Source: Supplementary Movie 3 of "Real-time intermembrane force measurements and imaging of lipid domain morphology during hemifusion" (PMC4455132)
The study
The authors built a Fluorescence Surface Forces Apparatus, which presses two supported lipid bilayers together in buffer while measuring force and thickness and imaging fluorescence. There are no cells or proteins. Each bilayer has an inner DPPE monolayer on mica and an outer monolayer of DOPC, brain sphingomyelin and cholesterol (1:1:1).

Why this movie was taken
It follows the lipid domains of two bilayers, not fused before, under high compression (sample 2, contact 2). It is a single greyscale fluorescence view through both bilayers. The dye, Texas Red-DHPE (1 wt%), prefers the liquid-disordered phase (Ld, DOPC-rich) and is largely absent from liquid-ordered domains (Lo, sphingomyelin- and cholesterol-rich). Where two unfused bilayers overlap, white means Ld in both, grey means Lo in one only, and dark means Lo in both. The surfaces are curved, so they meet in a rounded contact area. Room temperature; played 20 times faster than real time. No clock or scale bar is visible in the frames supplied; the exact moment of compression is not stated for this file.

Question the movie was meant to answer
What happens to the lipid domains in and around the contact while the bilayers are pressed together, and do the bilayers hemifuse?

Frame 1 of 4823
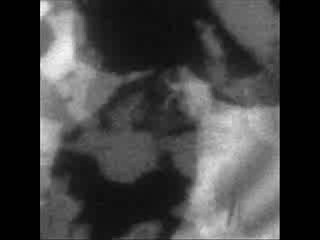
Two supported bilayers face each other across a thin film of buffer, each with a DPPE inner monolayer, probably solid-like at room temperature, anchored to mica and a mobile outer monolayer of DOPC, sphingomyelin and cholesterol. The outer lipids have separated: sphingomyelin and cholesterol pack tightly into Lo domains that largely exclude Texas Red-DHPE, while DOPC-rich Ld keeps the dye.

Because the view sums both bilayers, their two domain patterns overlap. Large dark regions above and below the centre fit Lo facing Lo, the broad bright region beside it fits Ld facing Ld, and intermediate patches fit Lo in one membrane only. The domains are large, with mostly smooth outlines, as expected where line tension shortens a fluid boundary. Between the two large dark regions lies a finer patchwork of dark and intermediate areas; this may be the contact zone, but one frame cannot establish that.

Pressing the bilayers together squeezes out water and loads the lipids. The experiment asks whether domains then move or dissolve, and whether the outer monolayers merge while the DPPE layers stay separate, which is hemifusion. The three brightness levels suit two unfused, phase-separated bilayers. Darkness alone is ambiguous, however, since expelling dyed outer lipid by hemifusion would also darken the contact.

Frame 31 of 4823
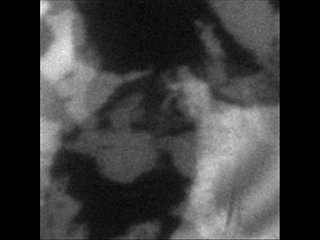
The outer monolayers hold their domain pattern over this short interval: Lo and Ld patches keep their positions and outlines, and no dark area nucleates or spreads. At the stated 20-fold speed this is probably about twenty seconds of real time. Lipids can diffuse within each phase over that time, so still boundaries mean no net reshaping, not frozen molecules.

The thin, pointed tongue below the upper Lo region also persists. In a single free fluid membrane, line tension should pull such a tip back. Either friction with the supported DPPE layer slows that, or the tip is simply where a domain edge in one bilayer crosses an edge in the other, which costs no line tension.

The three brightness levels remain, so nothing yet points to hemifusion or to domains dissolving under load. The signal falls by a similar 6–8% in Ld/Ld and single-Lo areas in one late step, so this is a change in illumination or display, not Texas Red-DHPE bleaching or lipid leaving one place.

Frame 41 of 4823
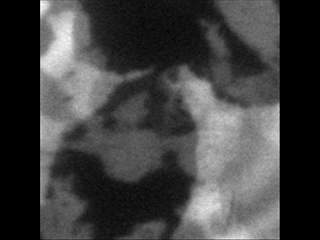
The two bilayers slide past each other as independent sheets, which is good evidence that they are not yet fused. One set of domain edges, including the flank of the upper Lo region, the narrow streak within it and the rounded lobe above the lower Lo region, jumps sideways together almost at once. A second set, including the long border of the bright Ld/Ld region, stays put. Each set keeps its shape, so the lipids did not flow or remix. Probably one mica surface shifted as the surfaces were driven together, carrying its bilayer along, with water still lubricating the gap. Dark and intermediate areas change size mainly because the overlap has changed, not because Lo is growing or dissolving.

Broad curved bands in the Ld/Ld region rearrange in the same step. Domains would not redraw so quickly, so optical interference responding to a changed gap is likelier; their arcs curve around the central patchwork, as fringes between two curved surfaces would around their closest point.

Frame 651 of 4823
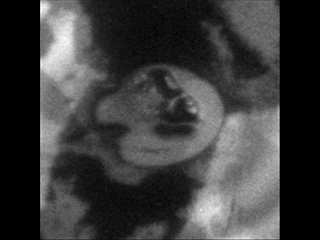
Compression forms a true contact, and inside it the original domain pattern is largely, though not completely, lost. A rounded area with a sharp rim appears within roughly twenty seconds of real time and then grows slowly. Several darker areas inside gain dye, while the bright Ld/Ld crescent first brightens and later dims, so the two converge, though the crescent stays brightest. A uniform optical change could not do both, so Texas Red-DHPE and its host lipids have probably redistributed, with Ld entering and Lo being excluded or remixed. In support, a dim band borders the contact and slowly replaces Ld along its left flank.

One dark Lo-like patch from the old patchwork resists. Its upper arm shrinks and nearly vanishes over the first two minutes or so, leaving a pill-shaped and a triangular dark remnant crossed by dye-bearing lines. That is direct evidence of Lo being depleted under load, and it makes trapped Lo the simplest reading of those two remnants.

A second change then runs the other way. A new dark band opens near the upper rim where dye had just been, mottling spreads beside it, and the bright spot in the left lobe fades. This fresh darkening may be the first hemifused spots expelling dyed outer monolayers, or Lo re-forming; without the thickness record I cannot choose. Dye across most of the contact argues against complete hemifusion.

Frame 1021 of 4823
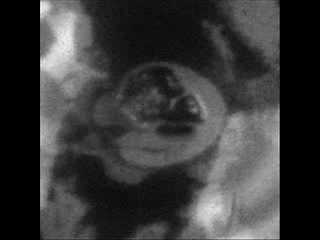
The contact is now losing dye-carrying lipid from an expanding inner patch, which favours local hemifusion over passively trapped Lo. Mottled darkening first spreads near the upper left of the contact, then joins the older dark areas until most of the upper interior is dim. A bright edge develops late along the patch's lower left and right borders. Merging outer monolayers would push out Texas Red-DHPE and its host lipids, which would pile up there. Lo growth could also exclude dye, so the thickness record is still needed.

The patch clears unevenly, and bright spots inside it may be trapped Ld lipid that cannot escape quickly. The crescent to its right and the lower contact keep their dye, so any hemifusion is partial, and the pill-shaped dark area hardly changes. On the left, the lobe dims while the dark notch below it brightens, suggesting lipid redistribution or remixing around the contact. Distant domains persist, so this response is local to the loaded region.

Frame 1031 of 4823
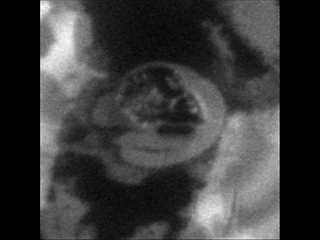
The bilayers show no resolvable reorganisation over these few seconds (probably under ten in real time). The sudden gain in fine detail is the video's compression refreshing, not lipid remixing, so apparent changes in texture, including the longer dark slit in the lower contact, should not be read as growth.

The sharper view does clarify the state of the contact. The dim inner patch is a dark network enclosing dye-bearing islands, and a thin dye-carrying strip still separates it from the pill-shaped dark area. That fits incomplete local hemifusion, with islands of outer-monolayer lipid left behind, though a mosaic of Lo and Ld could look similar. The brighter edge along the patch's right border persists, so if it is displaced Texas Red-DHPE and host lipid, that lipid has not spread away within seconds. Confinement or drag against the DPPE layers may slow its escape. The crescent and lower contact keep their dye, and the surrounding domains hold their borders.

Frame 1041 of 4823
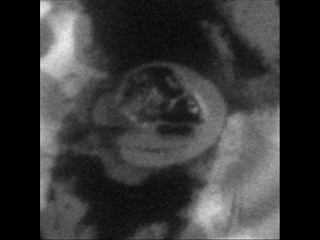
The contact keeps its overall organisation over these few seconds, so any hemifusion of the outer monolayers is now slow or temporarily stalled. The dim inner network, its dye-bearing islands, the thin strip above the pill-shaped dark area and the bright edge beside the crescent all stay in place. If the network is hemifused, the persistent islands and edge suggest that displaced Texas Red-DHPE and host lipid drain slowly, probably because they are confined between the bilayers. A Lo/Ld mosaic could also hold still this long, so this interval does not separate the two readings.

Outside the contact, the domain borders hold as well, and the broad brightness bands across the Ld/Ld region stay where they were, so the gap between the surfaces has probably not changed measurably either. The left lobe looks a little more distinct and some islands slightly smoother, but these differences are within the video's fluctuation.

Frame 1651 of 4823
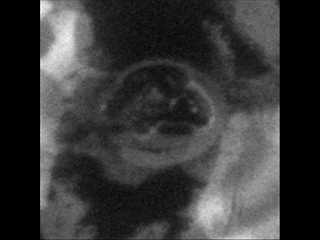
The outer monolayers keep losing dye-carrying lipid from the contact, and the cleared patch now grows outward on a moving front, so the apparent stall was just slow progress. Over what is probably six to seven minutes the patch gains about a third in area: its left border pushes into the dim left side, its upper right border rounds out, its right border advances into the crescent, and a small bulge noses down beside the pill-shaped dark area. The bright edge travels with the right border and stays narrow, and a similar edge lines the bulge. Free diffusion should have spread that lipid over minutes, so the front is probably still expelling Texas Red-DHPE and its host lipids, or they are held there. This strengthens the case for spreading hemifusion, though growing Lo could also push dye ahead of it.

Behind the front, the diffuse mottling clears, but the three brightest islands lose little of their contrast and do not move, so most outer-monolayer lipid drains while a few spots are pinned or trapped. The strip above the pill-shaped dark area thins and dims but still separates it from the patch. Later, the crescent dims and its outer rim blurs into its surroundings while distant domains persist, so bleaching alone is unlikely; lipid is probably exchanging across the contact edge.

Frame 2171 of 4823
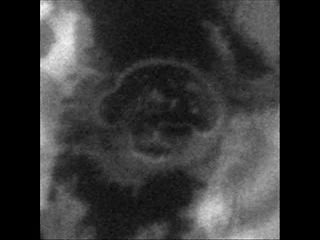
The outer monolayers now lose dye-carrying lipid on a second front, so clearing no longer spreads only from the first patch. In the lower contact, the long-lived dark slit widens from about mid-interval and gains a bright lower border, while the dye between it and the pill-shaped area dims but remains clearly brighter than either. That repeats the first patch's behaviour, so a separate hemifusion site has probably grown there, pushing Texas Red-DHPE and its host lipids ahead. Expanding Lo remains possible without the thickness record.

The first patch also advances, gaining about another third in area. Its left border swells late into a rounded lobe with a faint bright rim, suggesting uneven resistance along the front. On the right, the bright edge broadens and dims as it moves outward, and the inner crescent behind it clears. Several islands stay in place behind the front, as expected for trapped or pinned lipid.

Outside the contact, the smooth border of the Lo/Lo domain below breaks into small dye-bearing fingers, the longest growing steadily inward from early in the interval. Ld-rich lipid is probably being driven from the contact faster than it can spread, and pushing into the Lo domain. Farther domains barely change, and dye persists in the lower right contact, so clearing is still incomplete.

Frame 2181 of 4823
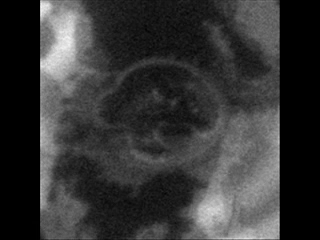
The contact shows no resolvable lipid reorganisation over these few seconds, so clearing is still a slow process. Both fronts stay where they were: the left lobe of the first patch keeps its outline, the dispersed edge on the right stays broad and dim, and the bright border below the lower slit remains. Displaced Texas Red-DHPE and its host lipids are therefore not escaping in a sudden burst. The domains outside also hold their borders, including the bright Ld/Ld area below and to the right of the contact.

The video's refreshed detail accounts for the finer texture and for some islands looking fainter. It also resolves a dye-bearing band, with a brighter knot in it, between the pill-shaped area and the slit. If both are hemifused, that band is probably outer-monolayer lipid caught between two cleared sites; an Ld strip between Lo domains could look the same.

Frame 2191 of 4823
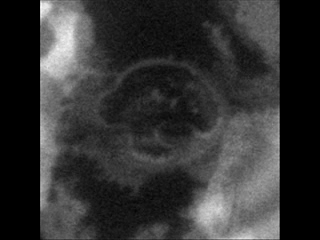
The outer monolayers show no resolvable reorganisation over these few seconds, so both clearing sites remain slow or briefly held. The first patch keeps its left lobe and its small lower-right bulge. The bright rim under that bulge looks a little more continuous, but this is within the video's fluctuation and does not establish a fresh release of Texas Red-DHPE and its host lipids. The lower slit keeps its bright border, and the dye-bearing thread above it persists though blurred, so the two dark areas have not merged.

The islands in the upper patch also stay in place, so their fainter look in the last note was not rapid drainage. Pinned outer-monolayer lipid would hold like this, as would a Lo/Ld mosaic, so the interval does not separate them. In the Ld/Ld region, soft shading changes slightly while the domain borders stay put, which fits an optical or compression effect better than lipid flow.

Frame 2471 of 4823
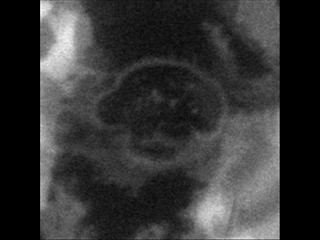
The outer monolayers keep clearing dye-carrying lipid over what is probably a few minutes, and the first and second sites are drawing closer. The first patch advances gradually: its left lobe swells behind a thin dye-rich rim, and its right border moves further into the crescent. The strip above the pill-shaped area weakens only slightly and still outlines it as a faint line, although the areas on either side are now almost equally dark. Below, the slit lengthens to the right and its bright border moves slightly outward. Dye between the sites dims but has not gone, so they have not merged.

Spreading hemifusion remains the better reading, with Texas Red-DHPE and its host lipids pushed outward, though growing Lo is not excluded. The rim stays fairly faint and the small bulge's edge softens, suggesting displaced lipid disperses about as fast as it arrives. A few compact islands persist, probably pinned lipid. Beside the lower right contact, the bright Ld flank dims slightly, perhaps through lipid exchange across the rim or a small gap change; distant domains largely hold.

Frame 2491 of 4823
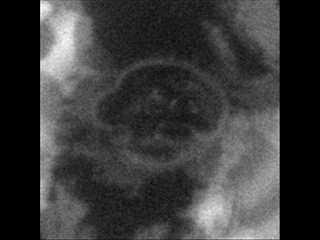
The outer monolayers show no resolvable reorganisation over this interval, probably less than twenty seconds of real time, so any hemifusion is still creeping rather than bursting forward. The first cleared patch keeps its left lobe, its dye-rich rim and its front in the crescent. The lower slit looks paler, but the whole field brightens by the same small step, so this is the video and not refilling by Texas Red-DHPE or a fresh release of lipid. Dye still lies between the two cleared sites, which have not merged.

Two islands hold their places; a third, nearest the right border, looks fainter, though this is too slight to call drainage. In the Ld flank, the diagonal bands and the domain borders both stay put once the brightness step is allowed for, so nothing here separates lipid exchange from a small gap change as the cause of the slight local dimming I noted earlier.

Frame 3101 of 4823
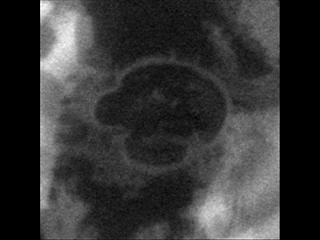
The outer monolayers keep clearing dye-carrying lipid over what is probably several minutes, mostly in the lower contact. The second site fills out gradually from a slit into a rounded pocket, spreading sideways while the band above it dims. The pocket now almost abuts the first patch, but a thin dye-bearing thread still divides them. Its survival suggests outer-monolayer lipid pinned or trapped between two fronts, since a freely mobile strip should drain or break up.

The first patch grows unevenly: its lower-right bulge pushes steadily down into the crescent, leaving a dye-bearing wedge beside the pocket, while its left and upper borders barely move. Those borders may be nearing the edge of the loaded zone, where pressure falls. All three islands stay in place and lose only about a tenth of their contrast, fitting very slow drainage of pinned lipid.

Just above the contact, small dye-bearing spikes now stand out from the rim into the upper Lo/Lo domain. Displaced Ld-rich lipid is probably pushing into Lo here too, as it did below.

Progressive, local clearing still favours hemifusion, though expanding Lo could also form smooth, rounded fronts. Distant domains largely hold, and the lower-right contact keeps its dye, so clearing remains incomplete.

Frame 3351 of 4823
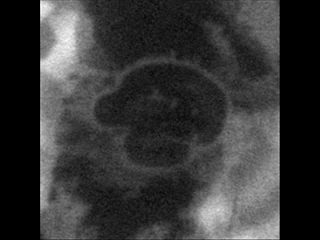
The outer monolayers still lose dye-carrying lipid over what is probably two to three minutes, mainly at the lower right, where the bulge of the first patch pushes downward and squeezes the dye-bearing wedge beside the pocket into a narrow neck. The lipid in that neck still links the rim outside to the thread between patch and pocket, so any outer-monolayer lipid draining from the thread could leave this way. Two Lo domains closing on each other could look similar.

The thread itself weakens only slightly: it is faint on its left, where patch and pocket look almost continuous, and clearer on its right, where it meets the neck. Slow drainage or bleaching would both do this. Elsewhere the outer outline barely grows, and the shoulder above the left lobe keeps its shape, so spreading probably weakens toward the edge of the contact. Islands hold their positions, including the third, consistent with pinned lipid. Dye outside the fronts and distant domains persist, so any hemifusion is still incomplete.

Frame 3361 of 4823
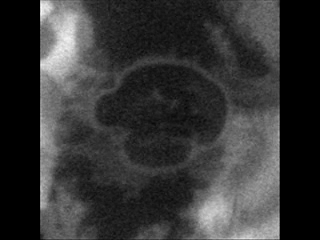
The outer monolayers show no resolvable reorganisation over these few seconds, so the joining of the two cleared sites is still slow. The lobe, the upper and right borders and the lower pocket keep their places behind the dye-rich rim. The dye-bearing thread between patch and pocket remains faint on its left and still meets the wedge on its right, so the last strip of outer-monolayer lipid has not drained or snapped.

The video's refreshed detail sharpens the shoulder above the left lobe and the two main islands, but neither has moved. If this is a fluid boundary under edge tension, a concave shoulder that persists suggests local resistance, perhaps drag from the DPPE layers; the still islands are consistent with pinned lipid. Neither hemifusion nor an Lo domain is favoured by so short a pause.

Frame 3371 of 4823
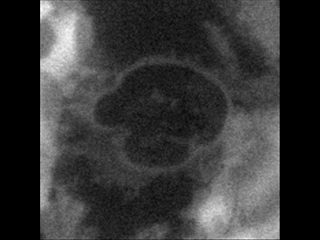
The outer monolayers show no resolvable reorganisation over these few seconds, so any hemifusion still advances too slowly to see at this interval. The first patch, its left lobe and lower-right bulge, and the pocket all hold their places inside the dye-rich rim. The thread between patch and pocket still meets the wedge on its right and stays faint on its left, so this last strip of outer-monolayer lipid has not snapped. The two main islands are softer but have not moved, consistent with pinned lipid.

The video is grainier here, which makes the shoulder above the left lobe look shallower, but its position has not changed. In the Ld flank beside the lower right contact, the broad bands and domain borders stay put, so no lipid exchange is resolved. The pause does not separate hemifusion from an Lo domain.

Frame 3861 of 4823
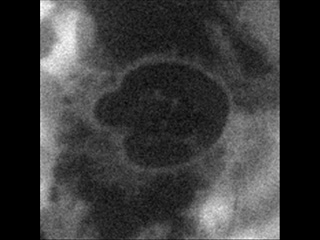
The two cleared sites now join around their outer edge, as the dye-bearing wedge between them narrows and closes over probably about five minutes. By late in the interval the lower-right border is convex but for a slight dent, with a faint smear leading in from it to the end of the thread. Texas Red-DHPE and its host lipids probably drained outward through the wedge, with the smear left as a remnant. The thread itself weakens along its length but does not vanish: with the strip above, it still outlines the pill-shaped area, so some outer-monolayer lipid remains trapped inside.

The concave gap fills while the other borders advance only a little. Edge tension shortening a fluid boundary would do this, though continued squeezing could too. The deep notch between the left lobe and the pocket persists, so any rounding is slow or locally resisted. Merging hemifused sites and coalescing Lo domains would look alike, so joining does not settle the mechanism. The islands stay in place, fainter, consistent with pinned lipid. The dye-rich rim and distant domains remain, so any hemifusion is still local.

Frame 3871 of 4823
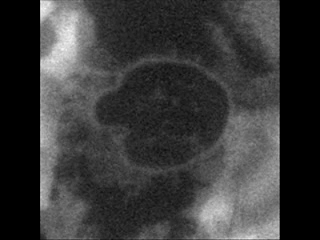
The outer monolayers show no resolvable reorganisation over these few seconds, so the newly joined region has neither burst outward nor visibly rounded up. Its left lobe, upper and right borders and former pocket keep their positions, and the deep notch between lobe and pocket persists. The dye-rich rim along the lower right looks thinner and more continuous, but this comes with the video's refreshed detail and is not a fresh release of Texas Red-DHPE and its host lipids.

The faint smear where thread and wedge met still reaches the lower-right border at its slight dent, so the wedge may not have closed completely. If so, a little outer-monolayer lipid probably remains there, able to drain slowly outward. The main islands stay faint and in place. Borders outside the contact hold too, including the bright Ld flank. Slow hemifusion and a settled Lo domain would both look like this.

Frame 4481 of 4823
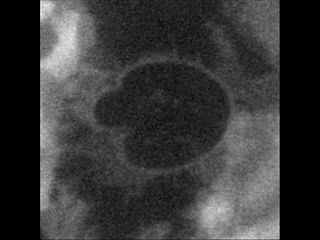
The outer monolayers finish closing the gap at the lower right of the cleared region, then change very little, so clearing is probably nearing a limit set by the loaded area. Early in this interval, probably six to seven minutes in all, the dent left by the wedge smooths into a continuous convex border, and the smear behind it disappears. The last outer-monolayer lipid there has thus probably drained outward, helped by edge tension shortening the boundary.

The left lobe and the right and lower borders creep out only slightly, and the whole region gains only a few per cent in area. The notch between the lobe and the former pocket survives, so something still resists rounding there, perhaps drag from the DPPE layers or lower local pressure. Outside the upper rim, the thin dye-bearing spikes lengthen further into the Lo/Lo domain, so displaced lipid is probably still moving outward slowly.

Inside, the three islands lose at most about a quarter of their contrast and the middle of the thread hardly changes, although growing grain makes them hard to see. Outer-monolayer lipid that has lost its way out therefore seems to stay trapped. The dye-rich rim and distant domains persist. A largely uniform interior fits local hemifusion well, but a single Lo/Lo area could look as dark.

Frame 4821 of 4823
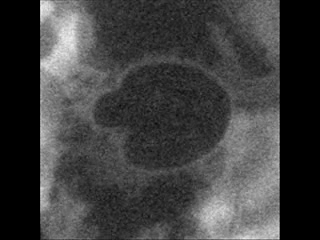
The outer monolayers have nearly stopped reorganising over what is probably three to four minutes, so clearing has reached a plateau. The left lobe, the right border and the lower border move by no more than about one per cent in enclosed area. The notch between the lobe and the former pocket also survives, so edge tension is too weak to round the region against local drag on this timescale. That stable outline supports the idea that the loaded area limits the front.

Inside, grain makes the three islands and the remnant outline of the pill-shaped area hard to see, but they are still there, in the same places and with almost unchanged contrast. A little outer-monolayer lipid therefore remains trapped behind the front. The dye-rich rim persists, probably as displaced Texas Red-DHPE and host lipids at the contact edge, and distant domains keep their borders.

Taken together, compression erased most of the local domain pattern, then dye-carrying lipid left from at least two sites that merged. Spreading hemifusion explains this sequence best. The cleared region is as dark as distant Lo/Lo areas and darker than the Lo/Lo membrane just above its rim, which has gained haze, but only the thickness record can exclude an Lo domain.

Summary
Two supported bilayers face each other. Their mobile outer monolayers are separated into dye-rich Ld and dye-poor Lo domains, over DPPE layers on mica. Times are estimates, assuming about 30 frames per second and 20-fold speed. In the first half minute (frames 1–41) the two domain patterns shift as independent sheets, as unfused bilayers can. By about 50 seconds (frame 73) compression has formed a rounded contact. Dark areas inside it gain dye and one Lo-like patch shrinks to a pill-shaped and a triangular remnant, so Ld has probably replaced much Lo. New darkening opens near the upper rim before frame 651 (about 7 minutes). By about 11 minutes (frames 1021–1031) an inner patch is losing Texas Red-DHPE, with a bright edge ahead of it. The patch creeps outward, and a slit in the lower contact begins to widen between about 18 and 24 minutes (frames 1651–2171). Meanwhile dye-bearing fingers push into the Lo/Lo domain just below the contact, and later spikes do so above it. The two sites join by about 43 minutes (frame 3861). Growth nearly stops by about 50 minutes (frame 4481), leaving a dark region with a dye-rich rim and a few faint islands through frame 4821. Distant domains largely persist throughout.

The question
The movie answers the question partly. It shows that compression erases most of the domain pattern locally (frame 1 against 651 and 1031), and that the dye then leaves the contact from at least two sites that spread and merge (frames 1031, 2191, 3361 and 4821). Domains well outside mostly keep their borders, but those bordering the contact gain dye-bearing fingers and haze. Hemifusion is the best reading: merging outer monolayers should expel dyed lipid, which fits the moving edge, the fingers outside and the clearing of nearly the whole contact. In the study's thickness movie of another run, hemifusion is likewise described as starting at the centre and spreading to the edge. It is not proven here, because the cleared region is only as dark as distant Lo facing Lo. Bleaching contributes too: grain rises while the brightest Ld stays almost equally bright, so the display was probably rescaled, and brightness is best compared within a frame. The thickness record, showing loss of about two monolayers, would decide.

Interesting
First, loss of the domain pattern precedes clearing. Replacing Lo with softer, DOPC-rich lipid may lower the barrier to hemifusion. I am fairly sure of the order but unsure of the cause. Comparing bilayers made only of Ld or only of Lo at matched load, with thickness measured, would test it.

Second, clearing starts at separate sites, the first within the original patchwork of domain edges. Edges or bilayer defects may seed hemifusion. In a different system, fusion driven by the HIV fusion peptide, Lo/Ld boundaries are the preferred sites and their line tension supplies energy (PMC4853434). For this movie it is tentative, since the bilayers shifted before contact. Repeated contacts, with each bilayer carrying a different dye, would show whether sites match edges more often than chance.

Third, three lipid islands and part of the thread stay in place to the end, losing contrast slowly, and the notch beside the left lobe survives too. Outer-monolayer lipid may be trapped or pinned by drag from the DPPE layers. I am fairly sure they persist, less sure why. Photobleaching recovery within islands, with bleaching controls, would separate trapping from bleaching; replacing DPPE with a fluid inner monolayer would test drag.

